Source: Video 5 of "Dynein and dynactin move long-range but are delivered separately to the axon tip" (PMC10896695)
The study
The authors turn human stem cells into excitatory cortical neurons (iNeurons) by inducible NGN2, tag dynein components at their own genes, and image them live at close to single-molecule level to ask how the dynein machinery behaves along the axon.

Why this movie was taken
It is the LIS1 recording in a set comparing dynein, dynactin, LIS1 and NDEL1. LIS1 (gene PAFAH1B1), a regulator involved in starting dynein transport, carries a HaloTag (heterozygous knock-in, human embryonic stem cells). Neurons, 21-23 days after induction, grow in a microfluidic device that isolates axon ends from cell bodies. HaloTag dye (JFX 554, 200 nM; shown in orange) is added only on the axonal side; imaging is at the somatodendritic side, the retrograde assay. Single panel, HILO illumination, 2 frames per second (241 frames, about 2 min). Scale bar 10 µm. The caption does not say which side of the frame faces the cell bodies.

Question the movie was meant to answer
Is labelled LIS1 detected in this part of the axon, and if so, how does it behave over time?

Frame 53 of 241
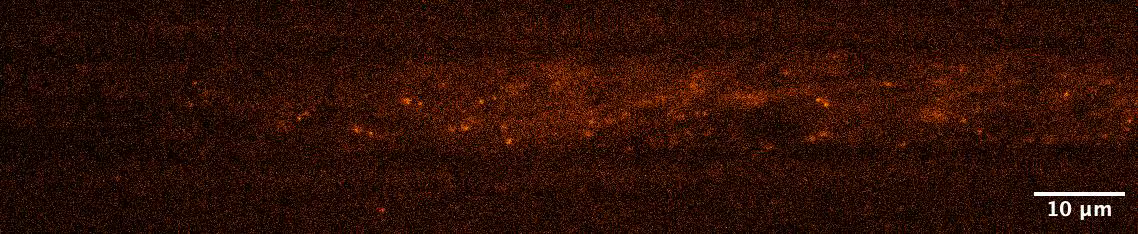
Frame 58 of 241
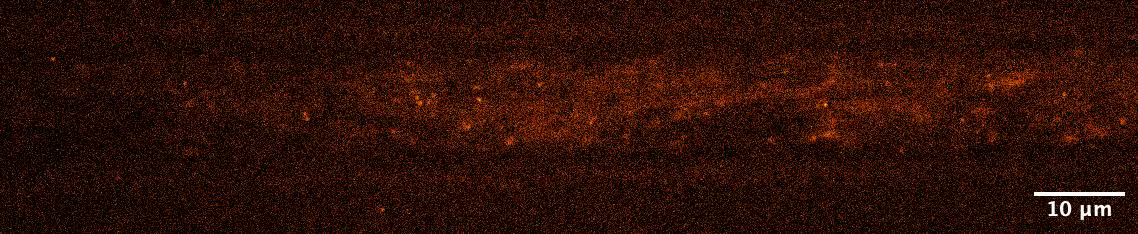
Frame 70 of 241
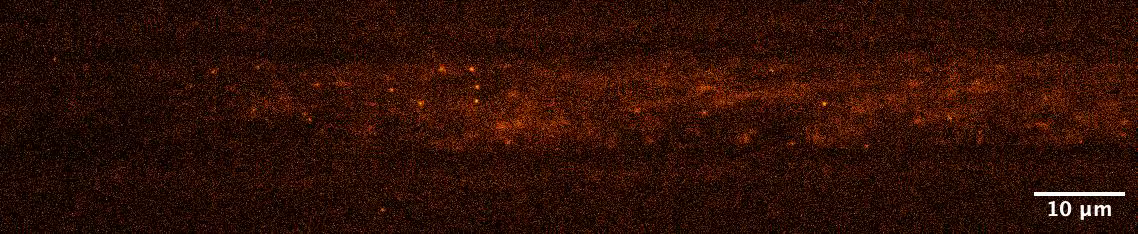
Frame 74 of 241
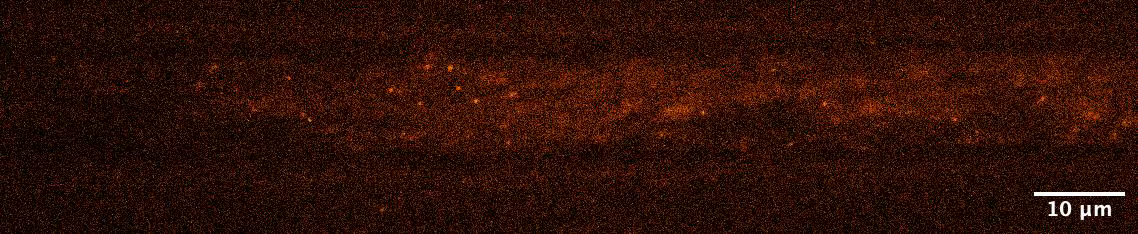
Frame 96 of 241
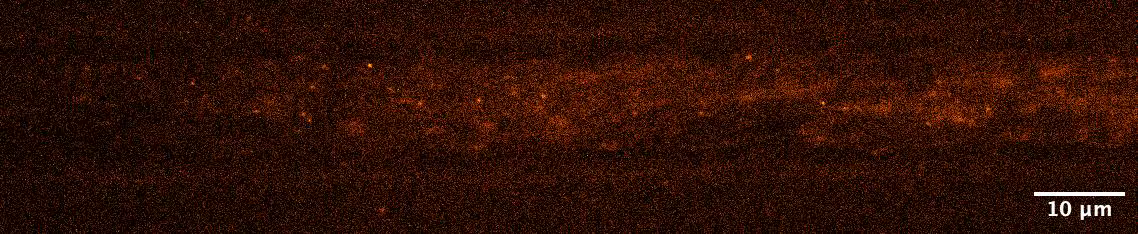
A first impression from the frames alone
A separate fast class of LIS1 runs, above 3 µm/s, in both directions. Most inbound puncta move at 0.6-2 µm/s. Two outbound runs (about 3.5-4 µm/s) and one inbound run (27 µm at 3.2 µm/s, almost constant) form a faster group with few values between. Outbound and inbound fast runs have similar speeds. The simplest reading is kinesin outbound and a well-loaded dynein team inbound. Another is that some axons in the channel have doubled back, so that a run that looks outbound is really retrograde and one that looks retrograde is kinesin-driven. A fast class could also mark a particular light, small vesicle. If LIS1 labelled at the tip really moves outward again here, it would point to reuse of LIS1 without a return to the cell body.

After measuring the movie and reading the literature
Fast LIS1 runs are real; class unproven
In nerve fibres dyed from their far end, a few LIS1 spots really move at about 3 to 4.5 µm/s in either direction; the outward ones match the outward LIS1 speed the paper already reports, and one movie has too few fast inward runs to say whether they form a separate class.

The test this claim turns on, whether inward speeds form one group or two, was run and cannot decide. Of 30 inward run segments, 3 exceed 3 µm/s and none lie between 2.28 and 3.13. A unimodality test does not reject one peak (p 0.13; 0.61 on log speed), but it would find a real class of this size only 18% of the time. Mixture fits disagree between raw and log speed, and one smooth distribution gives such a gap in just 1-4% of simulations. So a separate inward class is neither shown nor excluded here.

The three named runs are real, 3 of 3. Each is one spot per frame along a straight path, and displaced corridors almost never match them. The outward runs move at 3.9-4.6 and 3.25-3.64 µm/s, the inward one at 3.28 over 40 µm. The first outward spot brakes and parks by frame 69, and the second starts beside it, so they are one or two particles. Two further inward runs reach about 3.5-3.7 µm/s.

I lean to ordinary traffic, about 65%. LIS1 helps dynein start inward transport. The authors' inward LIS1 velocities show pauses and one broad hump with a tail, with no second peak (Fig. S2D), and one inward spot here passes through 0.8, 1.6, 3.2, 2.9 and 2.1 µm/s. Against this stand the gap, the steadiness of the named inward run, and that it averages slightly more than any of the 38 LIS1 tracks in Fig. 4C. Outward, the paper reports 3.67 µm/s for LIS1 and suggests a fast kinesin mode. The anterograde movie gave 11 of 26 outward detections at 2.75 µm/s or more, while 13 of 26 were slower than 1.9. The motors themselves are untested.

What the paper, as far as I read it, does not report is outward movement when dye is put on the axon side. One such dynactin spot is visible in V4, borderline in the automatic search, and none at this speed among 7 outward detections in the NDEL1 movie. Reuse of tip-labelled LIS1 is possible. Yet the dye is permeant, I found no leak control, and no spot was caught turning round; an apparent reversal was two spots. The untagged control excludes free dye as an easy source of moving spots in the dynein experiment, but not local labelling. Background rise here is not shared by V4 or V6, so leakage is unproven too.

Conclusion: real runs, known outward speed, class and reuse untested. Pooled LIS1 tracks and a soma-side dye-quenching or fluid-barrier control would decide.

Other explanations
Classes: a genuine separate fast inbound class, about 25%. For: the gap, In1 steady for 12 s. Against: S2D single hump over 38 tracks, one run crossing the gap, low n. A light-vesicle identity is untested.
How outbound LIS1 came to be labelled (shares of this separate question): (a) dye or labelled protein reaching the groove or soma side, about 60%. For: permeant dye, no barrier or leak control in the passages read, labelled haze. Against or neutral: background outside the band rises here (61.9 to 67.9) but is flat or falling in V4 and V6. The untagged control shows no processive signal (Fig. S1F), so the runs are unlikely to be free dye on cargo, but it does not test where tagged protein is labelled. (b) Tip-labelled LIS1 turned round or re-exported, about 25%. Against: 0 reversals caught; the V4 candidate was two spots at once. (c) Doubled-back axons, about 10%; axons not resolved, and Fig. 1B shows coaligned groove axons with some turning outside. (d) Mislinking: <3% for the core frames; joining out1 to out2 is unresolved, about 50%.

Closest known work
PMC10896695 (source; opened) is nearest: same protein, cells and outbound speed (3.67 vs 3.25-4.6 here), with dye on the soma side. Left as new: only that 1-2 fast outbound LIS1 particles also appear with axon-side dye, which may be leakage. PMC4893161 (opened, passages): anterograde dynein events about 1 µm/s, tied to kinesin-1; slower, not LIS1. PMC5132087 (opened, passages): BACE1 moves both ways at 1.40 and 1.31 µm/s, so similar two-way speeds are ordinary; max 2.45. PMC9025594 (opened, passages): LIS1/NDEL1 knockdown slows mitochondria; no LIS1 particle speeds seen. PMC5703968 (not opened; search opening only): dynein/LIS1 carried outward with short microtubules.

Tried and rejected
A check kymographs used a wrong axis; a check gave no output and was replaced by a check. The V4 inbound-to-outbound reversal suggested by a check was rejected: both spots coexist in frames 52-55. Greedy tracker over-extended out1 (59 µm); corrected in a check. Haze rise as proof of leak was rejected. My earlier statement that inbound speeds are continuous was withdrawn: the test has 18% power and the gap counts against it.

